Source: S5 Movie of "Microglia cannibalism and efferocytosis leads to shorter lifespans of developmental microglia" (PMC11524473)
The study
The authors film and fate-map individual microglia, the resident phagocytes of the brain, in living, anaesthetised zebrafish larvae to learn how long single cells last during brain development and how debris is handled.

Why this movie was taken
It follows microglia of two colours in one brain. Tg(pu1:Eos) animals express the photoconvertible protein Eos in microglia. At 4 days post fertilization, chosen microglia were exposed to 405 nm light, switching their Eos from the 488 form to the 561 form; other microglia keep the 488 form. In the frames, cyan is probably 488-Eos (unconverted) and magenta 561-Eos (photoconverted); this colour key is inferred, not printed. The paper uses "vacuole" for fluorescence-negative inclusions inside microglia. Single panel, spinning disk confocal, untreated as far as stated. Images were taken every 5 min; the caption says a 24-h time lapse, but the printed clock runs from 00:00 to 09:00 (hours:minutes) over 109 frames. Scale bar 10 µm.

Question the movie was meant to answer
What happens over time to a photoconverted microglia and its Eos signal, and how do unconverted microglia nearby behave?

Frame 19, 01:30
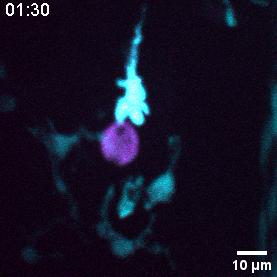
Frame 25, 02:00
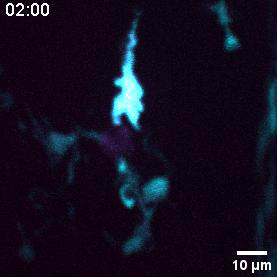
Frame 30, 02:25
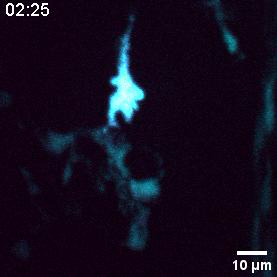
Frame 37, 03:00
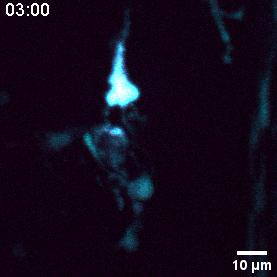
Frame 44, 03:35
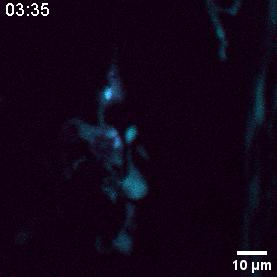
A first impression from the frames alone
A dim, rounded structure reappears where the dead microglia was, at nearly its size. Seen: by 02:45 a faint rim with a darker interior, about 11 µm wide, sits where the sphere had been relative to the brightest microglia, allowing for slow drift. It persists to about 03:20. Inference: Eos may have leaked out and left an unlabelled corpse, which neighbours' membranes now outline like a cast. A fold in one neighbour, or a cell filling the gap, would look similar. If it is a corpse, absence of Eos does not mean the debris is gone.

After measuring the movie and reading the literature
Neighbours form a shell where a microglia burst
In one filmed zebrafish brain, an immune cell lost its glow within minutes, and about 40 minutes later its neighbours formed a dim, dark-centred shell near the same spot, as if wrapping a body that no longer glowed, though the body itself was never labelled.

What is missing comes first: nothing in this movie labels a corpse, and there are no z-sections, so what lies inside the shell is untested.

A photoconverted microglia rounds into a sphere about 10.5 µm wide. Between 01:55 and 02:05 its red signal at the site falls from 106 to 2 grey levels. Neighbours that already touched it send processes across the spot within 10-25 min, and by 02:40-02:45 form a closed, dim shell with a darker centre. A circle fit separates the shell from empty control sites through 03:15. That fit also scores crossing processes in two earlier frames and returned its smallest permitted size, so size comes from the radial profile: 8-9 µm peak to peak, 10-11 µm outside. The shell lies about 2 µm from where drift would have carried the sphere. So the observation stands for this single event, starting later than frame 30 and recurring after frame 41.

The shell is neighbour cytoplasm: red-to-green 0.12, against 1.9 in the sphere. From 03:00 the brightest microglia spreads a cup-like cap; at 03:25-03:35 cap and body dim together by 85-90%. Rupture of that cell is the likely reading, not a tested one.

Other deaths give mixed support. In S2 a bursting cell leaves a neighbour-lined hollow, but at once, and its core later refills in part. In S1 and S6 a dimmed body stays for about two hours, but keeps visible label, and S1's thresholded area shrinks. Counts: hollow shell in 2 of 4 deaths followed; delay before enclosure in 2 of 3. A vacuolated neighbour or overlapping folds remain possible at about 0.4 together.

The paper prints this event in Fig 3a, including the capped ring, and concludes that neighbours clear the dead cell. Engulfment is not new. Its text ties sudden fluorescence loss to neighbours that instantly carry 561 puncta; here the label goes about 40 min before a closed shell, and I see no clear 561 puncta in the shell. Cup-like engulfment of necroptotic cells, even by two cells at once, is known in culture (PMC6796833). What remains is a small timing point from one event. Annexin, a DNA dye or a membrane reporter with orthogonal sections would decide it.

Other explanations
1. A neighbour filling the gap, the dark centre being its own vacuole or nucleus: 0.25. For: vacuoles are common in these cells; the left neighbour is continuous with the ring in frames 43-47; the ring did not follow tissue drift in frames 34-40. Against: at first several processes meet there; place and size are close to the dead cell's.
2. Folds or separate processes overlapping, nothing inside: 0.15. For: interior not empty; the fit also scores crossing processes at frames 28 and 31. Against: stable centre in frames 35-40, and the ring outlasts the brightest cell's dimming.
3. Residual membrane or Eos of the dead cell: under 0.03. Against: R/G 0.12 versus 1.9.
4. Compression, saturation halo or noise: under 0.02. Flat controls; rim extends well away from the saturated cell.
5. Axial drift bringing another plane into view: not measurable, not excluded.

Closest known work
Nearest: PMC11524473 (source, opened): same event, engulfment by neighbours already claimed. Left as new: in this event the label is lost before a closed shell is visible, and the shell has a dim centre.
PMC6796833 (opened): cultured necroptotic and pyroptotic cells are taken up by phagocytic cups; two live cells can rip one corpse apart. Same principle; differs in culture, cell type and labelled prey.
PMC11527359 (primer, opened): bursting, then debris rapidly engulfed by neighbours; no unlabelled body.
Abstract only: PMC10820749 (zebrafish retina, dying cell passed from Müller glia to microglia), PMC9592609 (mouse microglial debris cleared mainly by astrocytes), PMC4553390 (zebrafish microglia engulfing ablated neurons).

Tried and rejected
Red-channel search for a residual photoconverted rim: nothing convincing by eye, R/G close to neighbours. Cross-correlation drift gave zeros and was discarded; vessel centroid used. First circle fit gave no output; the replacement hit its lower size limit, so its diameter is rejected. S8 marked site: marked cells stay saturated or overlapped, no test. Transfer of bright-cell content into the ring: joint dimming of cap and body fits one continuous cell better, but is not proof; rupture of that cell is inferred. No further measurement could be run: the call limit was reached.

